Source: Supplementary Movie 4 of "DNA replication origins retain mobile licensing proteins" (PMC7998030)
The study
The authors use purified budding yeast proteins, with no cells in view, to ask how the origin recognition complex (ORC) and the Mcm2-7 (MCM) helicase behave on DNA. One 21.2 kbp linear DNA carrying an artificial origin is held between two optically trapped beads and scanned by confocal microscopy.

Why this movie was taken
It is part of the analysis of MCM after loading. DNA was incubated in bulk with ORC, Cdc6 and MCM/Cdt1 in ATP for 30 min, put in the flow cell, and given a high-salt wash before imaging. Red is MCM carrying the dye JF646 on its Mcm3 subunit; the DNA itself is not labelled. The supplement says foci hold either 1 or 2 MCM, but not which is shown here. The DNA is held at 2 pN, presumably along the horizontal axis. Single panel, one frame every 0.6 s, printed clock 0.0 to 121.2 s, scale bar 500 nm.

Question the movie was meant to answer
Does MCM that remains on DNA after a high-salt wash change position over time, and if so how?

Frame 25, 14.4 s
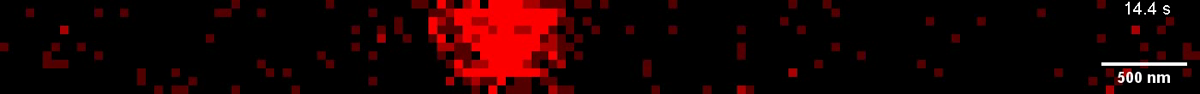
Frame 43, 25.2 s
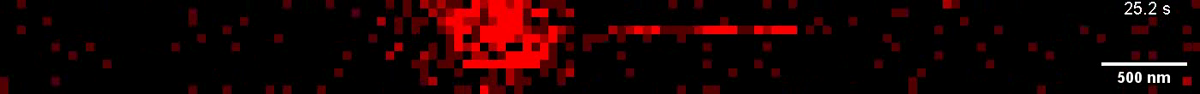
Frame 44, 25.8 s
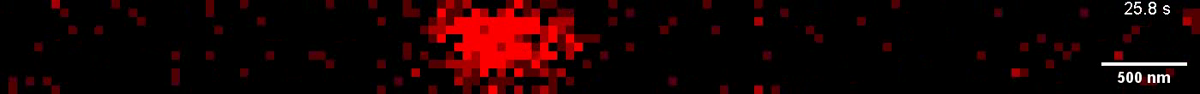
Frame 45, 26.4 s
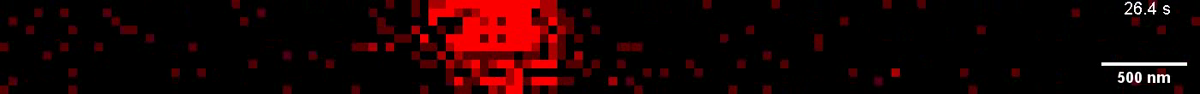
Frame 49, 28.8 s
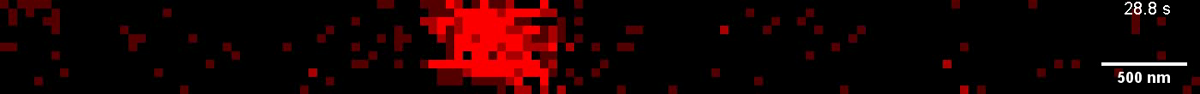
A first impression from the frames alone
Part of the salt-resistant MCM appears to move along the DNA in one step, stay there about 20 s, then go dark separately. Seen: at 13.8 s one flank moves outward by roughly 75-100 nm while the other stays put. The wider shape lasts until about 33.6 s. At 34.2 s mainly that flank loses its signal. Inference: the focus contains at least two labelled MCM units, and one moved by a few hundred base pairs relative to the other. Shift of the whole tether or defocus should affect both flanks. If so, these MCMs were not locked in one head-to-head double hexamer, or they were two separate double hexamers at one site. An abrupt step followed by a long pause is also not what smooth, continuous slow sliding would give. The core is saturated, so arrival of a new MCM, or one dye becoming brighter on that side, remains possible.

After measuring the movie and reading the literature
One MCM spot probably hides two mobile groups
In one filmed spot of salt-resistant replication helicase, one side spreads outward along the DNA and later goes dark on its own, which is best explained by at least two separately bound groups of helicase drifting slowly relative to each other, not by one rigid unit taking a special step.

Loaded MCM is usually a head-to-head double hexamer, so labelled MCM that stay in one spot are read as one object. In this movie the first reader saw one flank of a salt-resistant focus step outward, wait, then vanish.

What fails or cannot be tested comes first. Trap force, bead position, unclipped counts and two-colour MCM are not available. The spot's shape alone does not prove two emitters: a single spot of free width fits frames 19-57 as well as two points, slightly better at equal parameters. And a step followed by a pause is not established. The right group drifts back before it is lost, and a random walk gives as large a step in 6 % of traces at its own estimated diffusion constant but 84 % at the paper's mean.

The observation itself stands, in one focus. Right-flank photons double over frames 23-24 while the left flank does not change. A spot of one-dye width is strongly rejected for frames 19-57. Bright ORC in Movie 1 stays at 147-158 nm, so brightness does not explain 190-212 nm. Modelled as two groups, the right one moves about 90 nm, roughly 0.3 kbp, and the left less than 20 nm. Total signal rises by 42+-22 photons, well short of one dye, which argues against arrival. At 34.2 s about half the light goes in one frame, mainly from the right; what remains is narrow and 66 nm to the left. That combined change is the strongest evidence that spatially separate MCM groups share the spot. Slack in the DNA between them could mimic sliding.

So the inference that these MCM were not one locked double hexamer is probable, about 0.75. It does not show a double hexamer coming apart: with 3-4 dyes at the start and 1-2 lost, two double hexamers side by side serve as well as separated singles. Bleaching and dissociation are not told apart.

The paper plots what is probably this focus in Fig. 4c as one centroid trace, matched by eye, though that trace ends earlier. It does not allow splitting and cannot resolve emitters nearer than about 250-350 nm. The nearest papers I opened already report several mobile double hexamers per origin (PMC8961423) and state that a spot with two MCM may be two single hexamers (PMC10593741). What is left is one worked example, with no repeat: Movie 5, the only other movie after the wash, samples every 120 s, and shows separate foci moving independently and 2 of 7 sampled foci wide.

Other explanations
(1) One broad, fast-jittering complex blurred within the scan: fits the shape as well as two points; against it, the width collapses and the centre jumps by 66 nm in the frame of the intensity loss. 9 %.
(2) Arrival of a new MCM on the right: a free red molecule crosses the field about 2 um away at 12.6-13.8 s, but total signal rises by 42+-22, about a third of a dye. 6 %.
(3) Fixed emitters trading brightness: needs complete exchange and fits 10 log-likelihood units worse with one more parameter. 4 %.
(4) Whole-tether or stage shift: 9 units worse, same number of parameters; left flank does not follow. 2 %.
(5) Slack or loop change in the DNA between two fixed MCM: would look the same without force or bead data; not excluded. 3 %.
(6) Defocus or display clipping: left flank steady; bright controls stay narrow; simulated co-located emitters give no false split under the assumed blinking and jitter. 1 %.

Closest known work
PMC8961423 (opened, passages; nearest): proposes that a loaded MCM double hexamer can be repositioned so another loads at the same origin, shows multi-MCM foci, and rare fast sliding (2-40 kbp2/s) in 0.5 M NaCl. Same: several mobile loaded MCM per site. Differs: not slow relative motion inside one focus.
PMC10593741 (opened, passages): same technique; states that a stoichiometry of 2 in a diffraction-limited focus cannot distinguish a double hexamer from two single hexamers. Same: the ambiguity. Differs: stated as a caveat, not seen in the passages read.
PMC7998030 (opened, source): slow diffusion of centroids.
PMC6701924 (abstract only): mutant MCM loaded in pairs but unstable as double hexamers.
Left as new: one direct example of relative motion and separate loss within one focus.

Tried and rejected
My first draft said two emitters beat one by 36-130 log-likelihood units; that compared against a fixed-width single point only. The added free-width test removes it as proof of two emitters. Narrower assumed PSFs (140-155 nm) also let the free-width single spot win in several windows. Equal or unequal brightness of the two groups is not determined (fractions 0.27-0.40 for the left in free fits, against about half left after the loss). Left position moves from 2732 nm in free fits of frames 52-57 to 2820 nm after the loss, a mismatch that shrinks to 2789 nm with equal brightness. Frames 1-12 are unresolved (separation about 85 nm) and the A/B order there is unreliable. Random-walk D of the one-dye trace came out negative, i.e. below noise. Some per-frame fits diverged (frames 45 and about 130-131). Dye count 3 or 4 undecided.

